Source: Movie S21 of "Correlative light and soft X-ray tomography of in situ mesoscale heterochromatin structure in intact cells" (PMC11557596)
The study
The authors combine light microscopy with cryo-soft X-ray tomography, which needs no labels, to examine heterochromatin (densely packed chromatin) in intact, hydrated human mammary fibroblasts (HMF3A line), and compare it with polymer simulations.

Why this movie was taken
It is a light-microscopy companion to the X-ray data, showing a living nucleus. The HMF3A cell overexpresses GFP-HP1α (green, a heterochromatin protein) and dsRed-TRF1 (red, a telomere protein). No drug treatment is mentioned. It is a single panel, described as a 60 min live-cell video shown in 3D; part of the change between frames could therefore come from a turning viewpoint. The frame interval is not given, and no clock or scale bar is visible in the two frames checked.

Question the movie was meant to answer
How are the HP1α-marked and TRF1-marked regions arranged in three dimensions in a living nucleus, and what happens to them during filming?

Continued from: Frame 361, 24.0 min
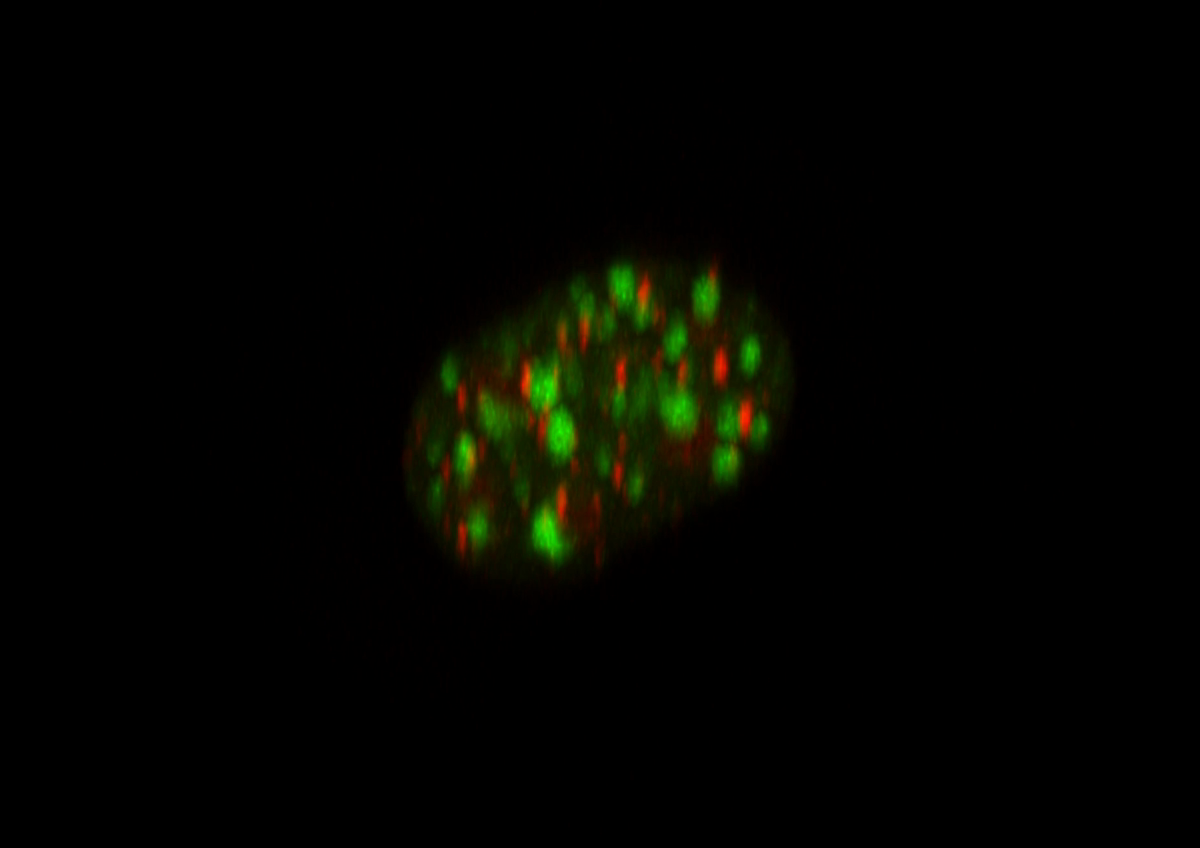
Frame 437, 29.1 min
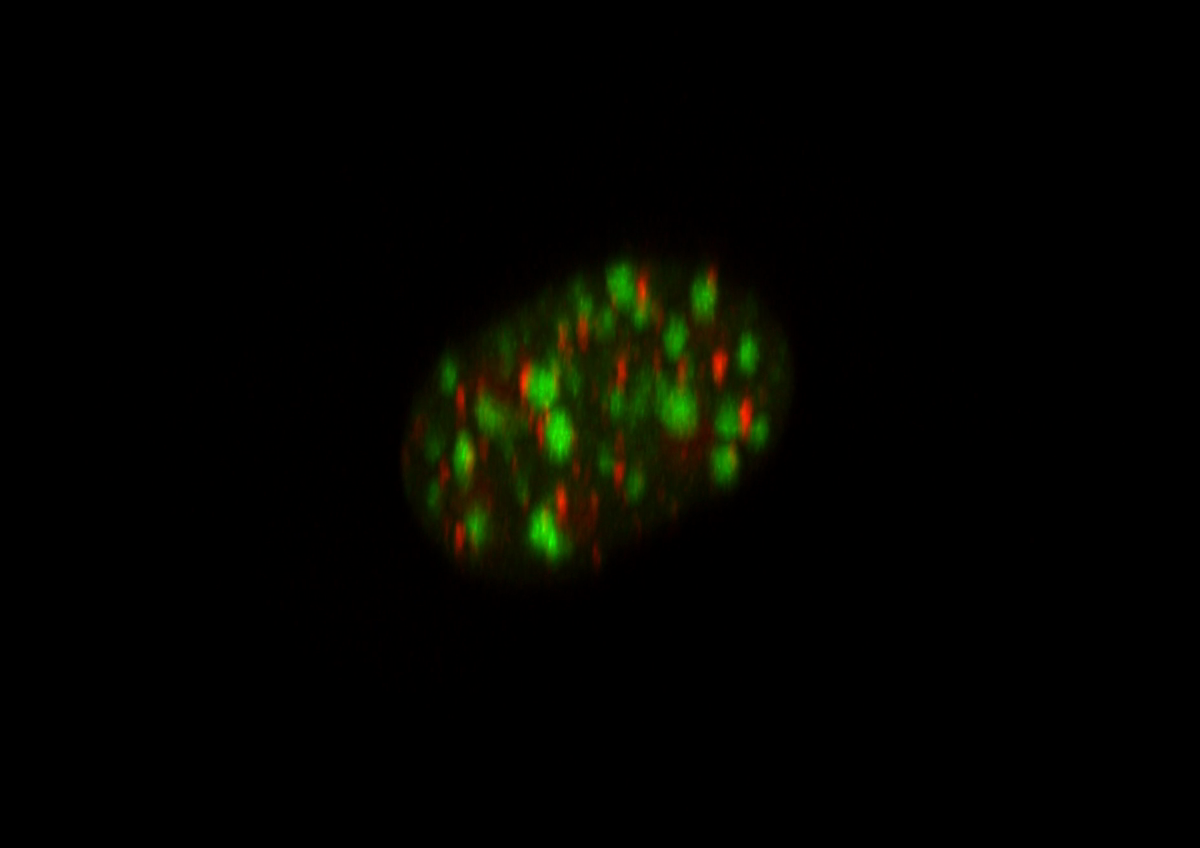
The nucleus keeps its heterochromatin and telomere arrangement for another five minutes, and its turning stops. Foci along the upper edge and several low in the nucleus now shift slightly the same way while those near the centre barely move, so a small translation with little rotation explains this interval. The turning at 16–24 min was part of a rocking motion.

One telomere may be starting to move on its own. Near the upper edge, the gap between the two neighbouring TRF1 foci narrows by about a tenth in the face-on view, more than for other telomere pairs, though it must continue to count as an approach.

The perinucleolar HP1α crescent stays broad until 28 min and is compact with a dim extension at 29 min, another brief fluctuation. The large HP1α domain at the lower margin, which borders a nucleolus, looks two-lobed at 26, compact at 27–28 and two-lobed again at 29 min; it has not split and may contain two packed subregions only intermittently resolved. The central telomere sits slightly to one side of its HP1α partner but remains beside it.

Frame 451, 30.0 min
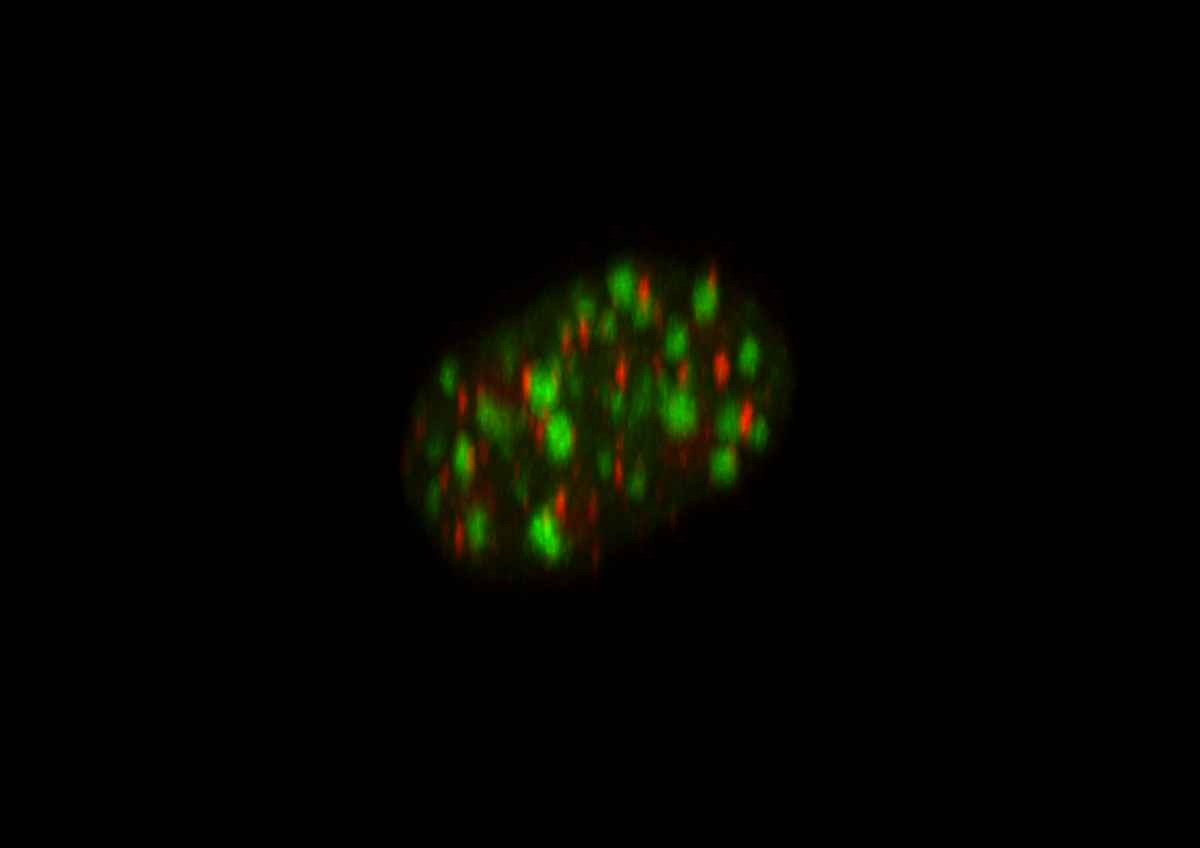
The nucleus keeps its heterochromatin and telomere layout, moving only slightly in this one minute. Most HP1α domains and TRF1 foci share a small drift, with the upper ones moving further along the nucleus than several low ones. Any turn is only about a fifth of a degree, close to what can be resolved, although the face-on view gives the same small value. Each volume is shown for a full minute before the next replaces it, so the abruptness of a step says nothing about how fast chromatin moves.

The perinucleolar HP1α crescent is broad and more even again, within its usual fluctuation and without an obvious change in its outline face-on. The lower two-lobed domain looks more continuous but has not clearly fused. On the elongated HP1α domain, the TRF1 focus stands out at the flank, supporting a telomere beside this heterochromatin rather than inside it. The overlapping pair remains distinct.

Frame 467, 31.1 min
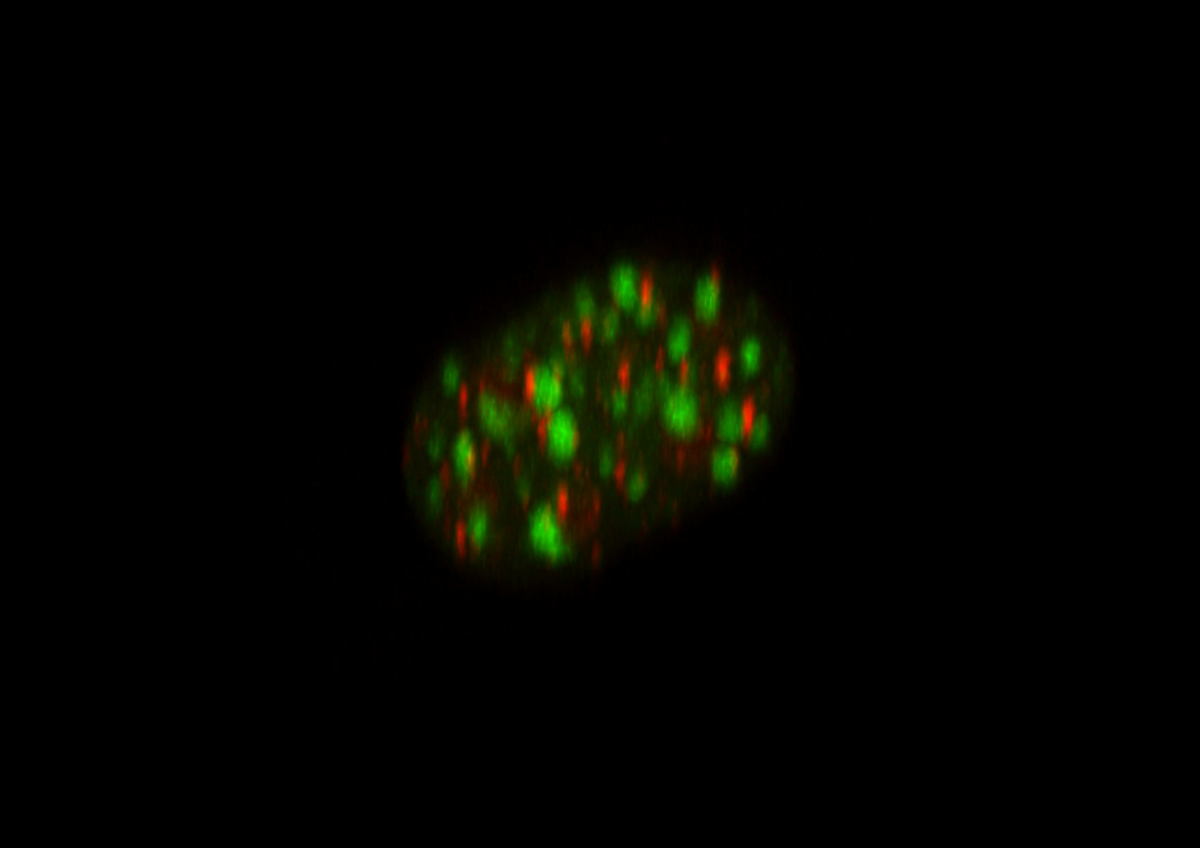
The nucleus keeps its layout through one more small step. Nearly all HP1α domains and TRF1 foci shift in the same sideways direction, so translation of the nucleus dominates, with a turn of only about a quarter of a degree. Debris beside the cell stays fixed in the companion bright-field view, so the nucleus probably moves within the cell rather than with the stage.

The shift is uneven: the overlapping HP1α pair, the TRF1 foci on its flank and the central telomere move further than most neighbours, while the large central domain barely moves. Chromatin in the nuclear interior may be flexing as a connected neighbourhood, but slight rotation of structures lying at different depths would look similar. The pair stays distinct.

The TRF1 focus on the elongated HP1α domain overlaps its edge again, so that separation was only transient. The perinucleolar crescent stays broad, and the lower domain is continuous with a small side lobe, so neither shows stable remodelling.

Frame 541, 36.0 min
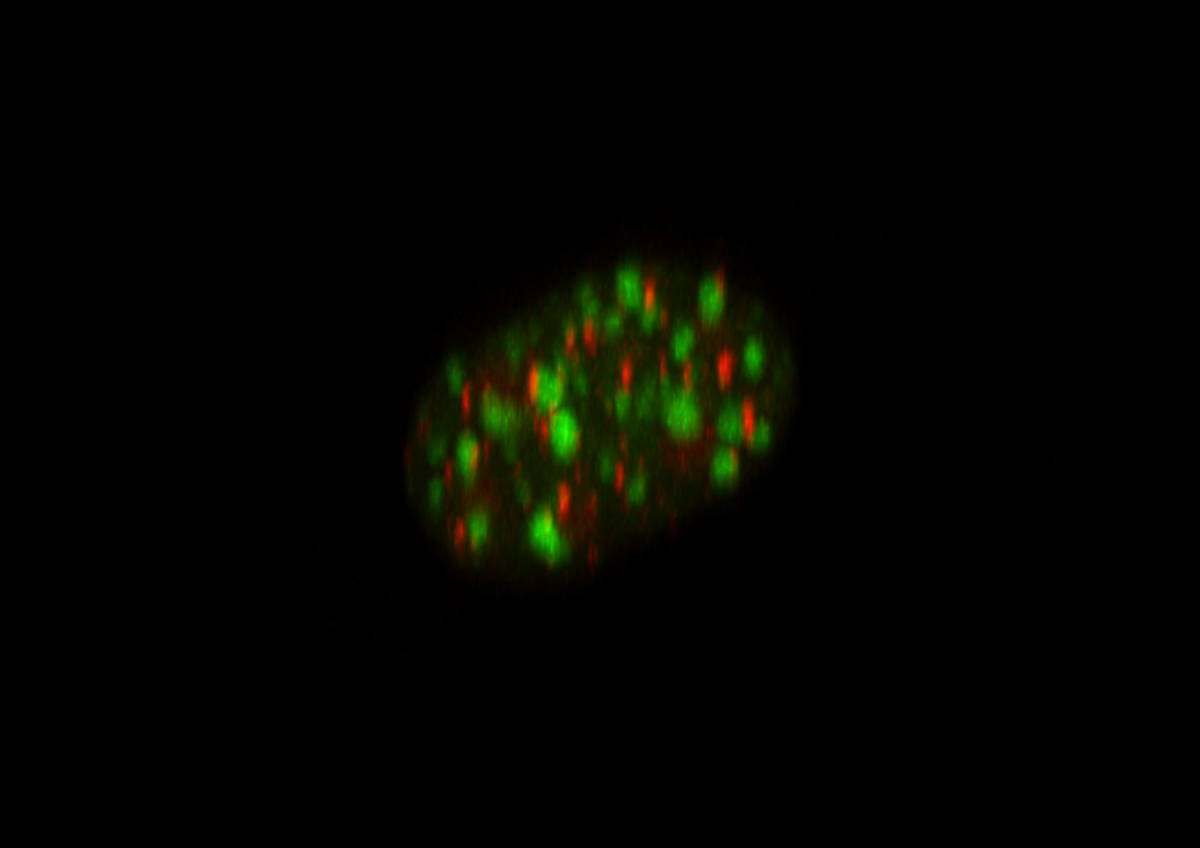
The nucleus turns again as one body, by a little under a degree, while its heterochromatin and telomeres keep their neighbours. HP1α domains and TRF1 foci along the upper edge shift one way, while the large low domains barely move and several low TRF1 foci shift back. The face-on view shows the same angle, so this is nuclear rotation, in the sense that has prevailed since 16 min; the net turn since then is now between two and three degrees. The cytoskeleton probably drives it. Much of the upper shift comes in the last one-minute step.

Near the upper edge, the two neighbouring TRF1 foci end slightly closer than before, and the upper one becomes brighter, probably as it comes nearer to the imaged depth face-on.

The overlapping HP1α pair stays distinct. The telomere on its flank overlaps its edge slightly more, and the one on the elongated domain stays at its side; both fit peripheral association or projection. The perinucleolar crescent narrows, then looks broad again by 36.0 min, within its usual range.

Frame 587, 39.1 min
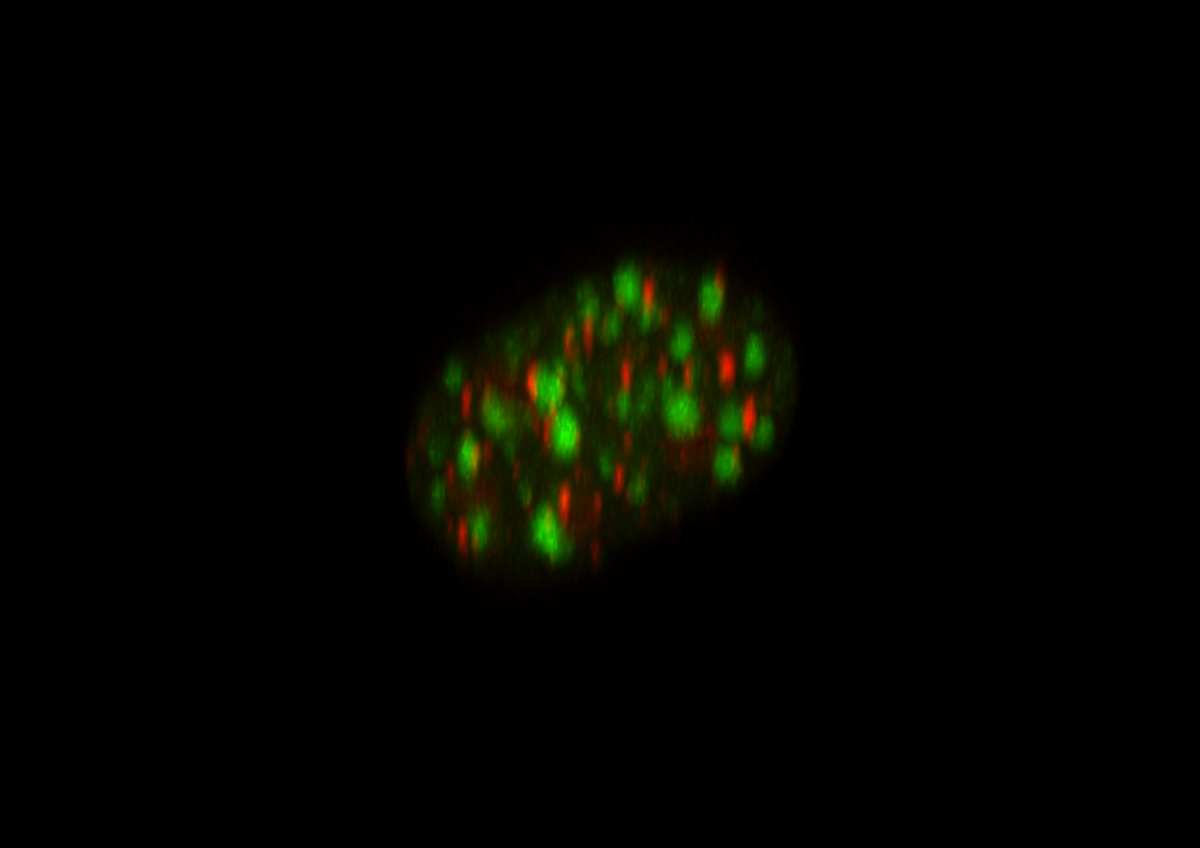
The nucleus turns back, by about 0.6 degree, reversing the sense of its earlier rotation and carrying its heterochromatin and telomeres with it. HP1α domains and TRF1 foci along the upper edge shift one way and several low ones the opposite way. The face-on view records the same reversal, so the nucleus rocks about its place instead of rotating steadily, and no change of viewpoint is involved.

A TRF1 focus low in the nucleus lies at the edge of a nucleolus and within its TRF1 haze. It has been there all along, with brightness that varies between volumes, so its clearer appearance at 39 min is a fluctuation rather than a telomere arriving or new TRF1 binding.

The perinucleolar HP1α crescent narrows again, within its usual range. The TRF1 focus on the elongated domain overlaps it more at 38 min, then separates at its flank. The overlapping pair stays distinct, and the two upper TRF1 foci hold a nearly constant spacing.

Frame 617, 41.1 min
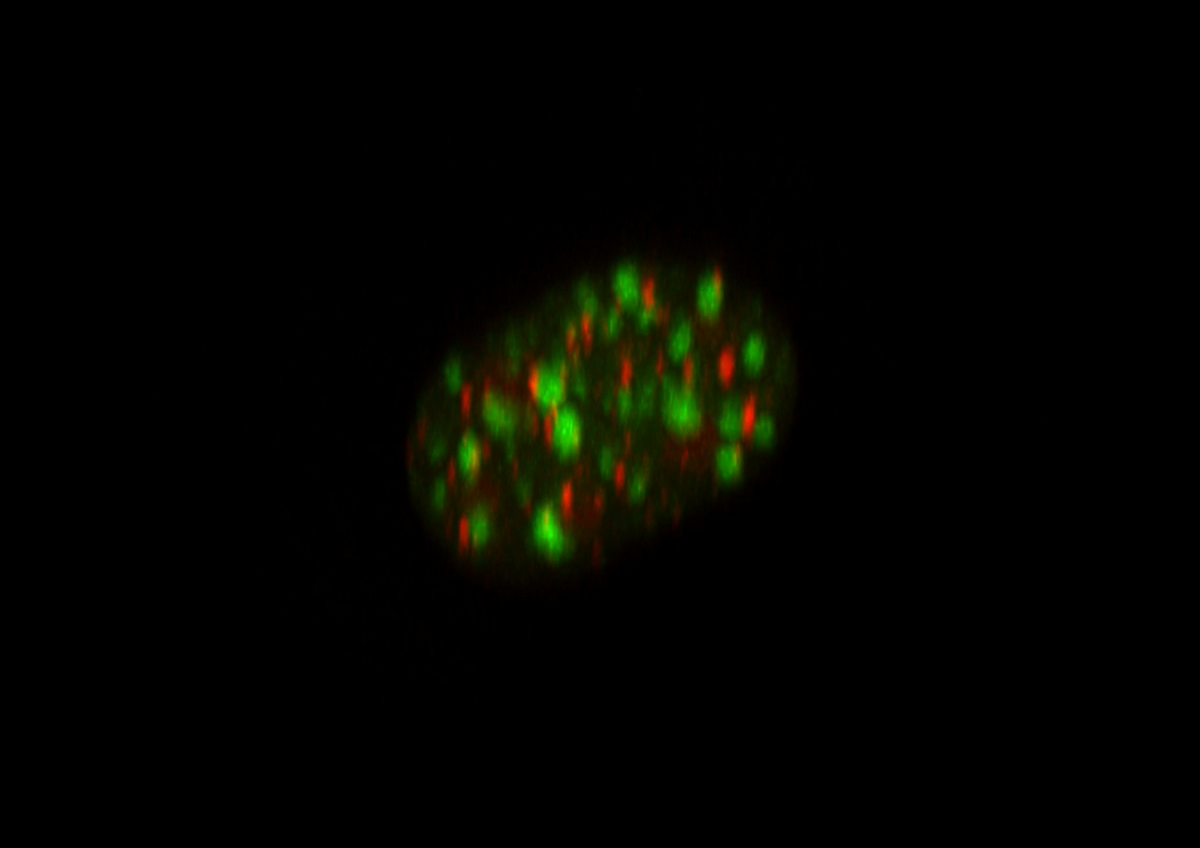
One telomere now moves closer to its neighbour while the nucleus as a whole rocks slightly further back. Near the upper edge, the gap between two TRF1 foci shrinks by about a fifth in these two minutes, seen most clearly face-on, where other telomere pairs keep their spacing. This is movement of telomeric chromatin relative to its surroundings, not a by-product of nuclear rotation.

The turn itself is only 0.3 to 0.5 degree. HP1α domains along the upper edge shift slightly one way, TRF1 foci near the overlapping pair and low in the nucleus shift the other, and most foci also rise a little.

The perinucleolar HP1α crescent is slightly broader by 41.1 min, within its usual range. TRF1 signal at the apparent junction of the overlapping pair is clearer at 40 and 41 min. Since the two domains are a domain width apart face-on, this is a telomere seen in projection near both and need not link them. The TRF1 focus at the nucleolar edge low in the nucleus keeps its place.

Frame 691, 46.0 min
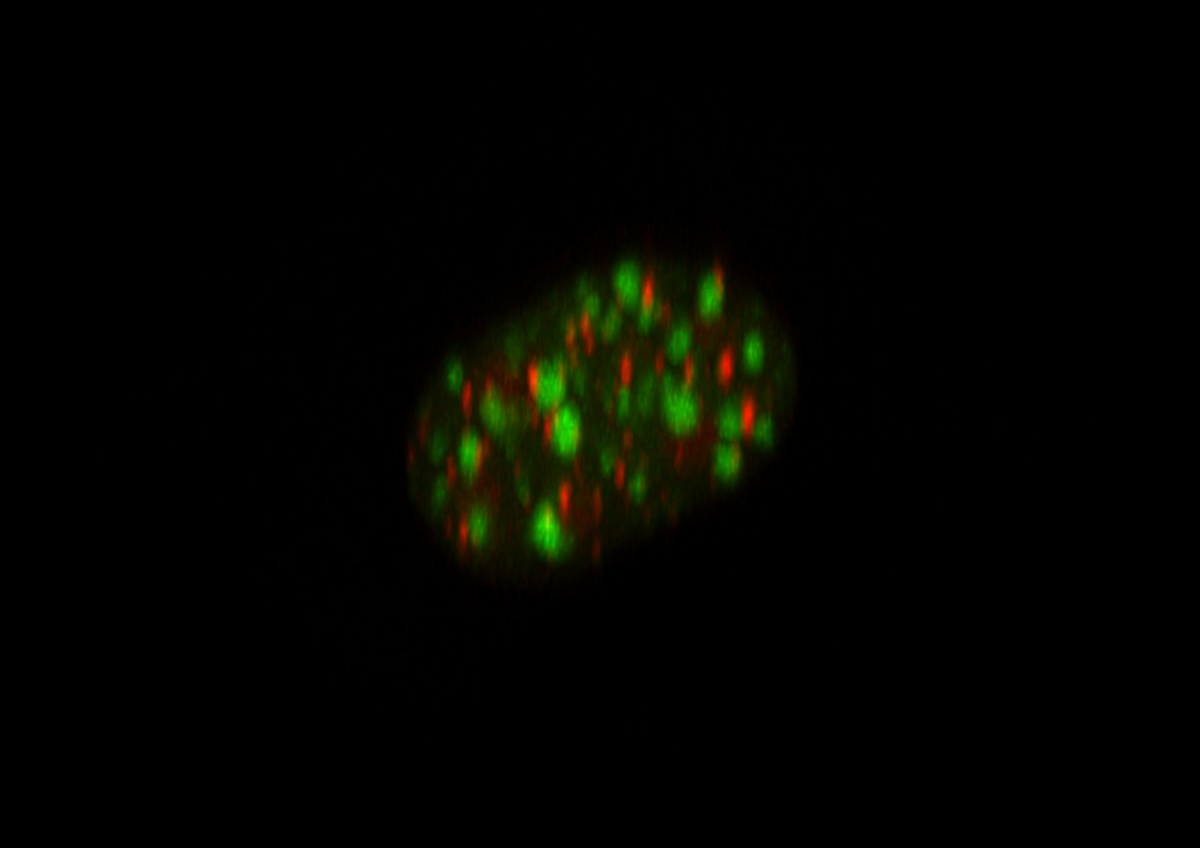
The nucleus keeps its heterochromatin and telomere arrangement for another five minutes, with most HP1α domains and TRF1 foci moving slightly upward together. The low domains follow rather than moving back, so the nucleus mainly translates, with a turn of only about a fifth of a degree.

Near the upper edge, the two neighbouring TRF1 foci keep the shorter spacing they had reached by 41 min, a little under two focus widths face-on. The approach has paused but not reversed, which makes it more than jiggling.

The perinucleolar HP1α crescent stays broad at first, then by 46.0 min has a narrow main body and an unusually faint extension. The overlapping pair remains distinct.

The TRF1 focus on the elongated HP1α domain moves from overlapping its edge to standing at its flank by 46.0 min, again supporting a telomere beside this heterochromatin. The TRF1 focus at the nucleolar edge low in the nucleus persists, and the focus beside the low HP1α domain at one end keeps its brightness, so no telomere is lost.

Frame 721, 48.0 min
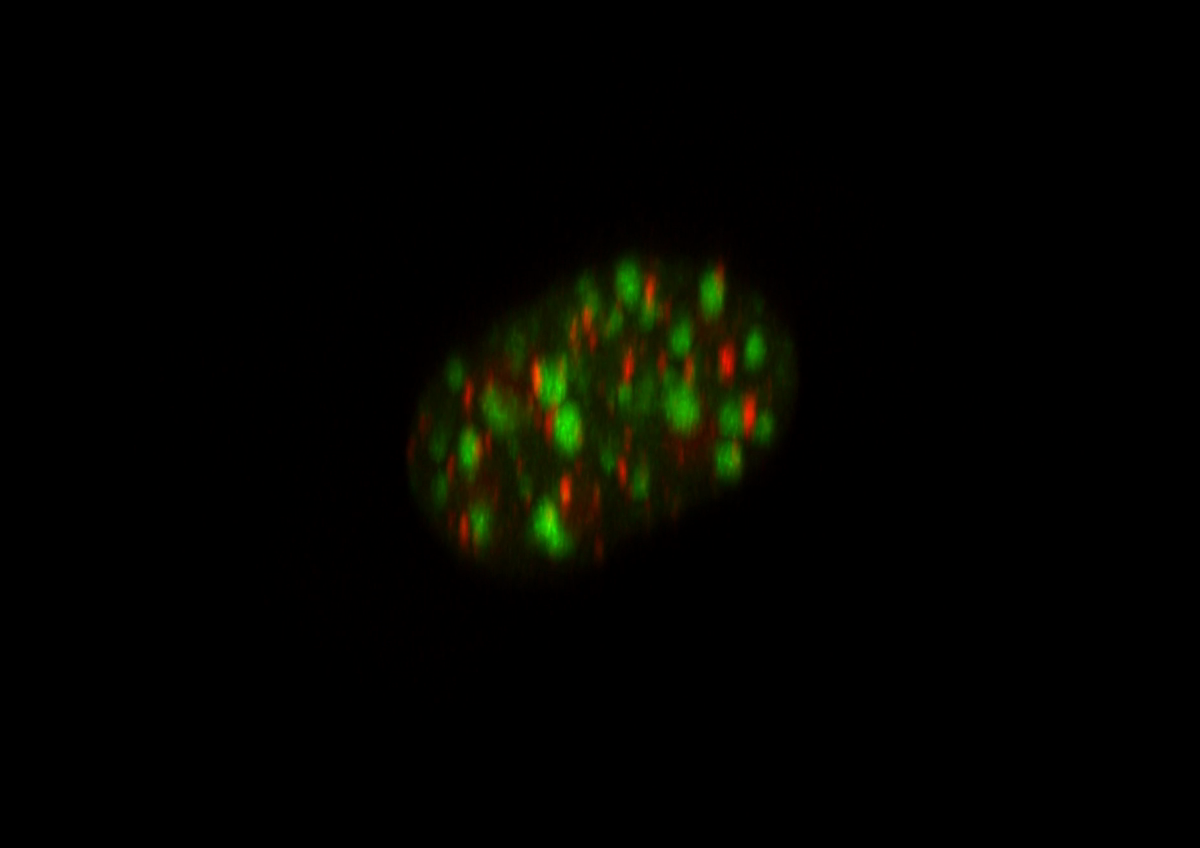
The nucleus keeps its heterochromatin layout while two telomeres near its upper edge move closer together. Face-on, their spacing falls by another tenth or so over these two minutes, to well under two focus widths, resuming the approach that had paused since 41 min. In this oblique view, a long TRF1 streak here also resolves into two foci, the upper one being the neighbour that is approached and the lower one lying at another depth, so three TRF1 signals are now close together.

Most HP1α domains and TRF1 foci move upward and many also sideways in the same direction, mainly in the step to 48.0 min. The low domains join in and there is almost no turning, so the nucleus translates as a body.

The perinucleolar HP1α crescent becomes somewhat broader again, within its usual range. The TRF1 focus above the large low domain, at the edge of the same nucleolus, moves up further than the domain does, probably through local chromatin motion or a depth change. The overlapping pair stays distinct.

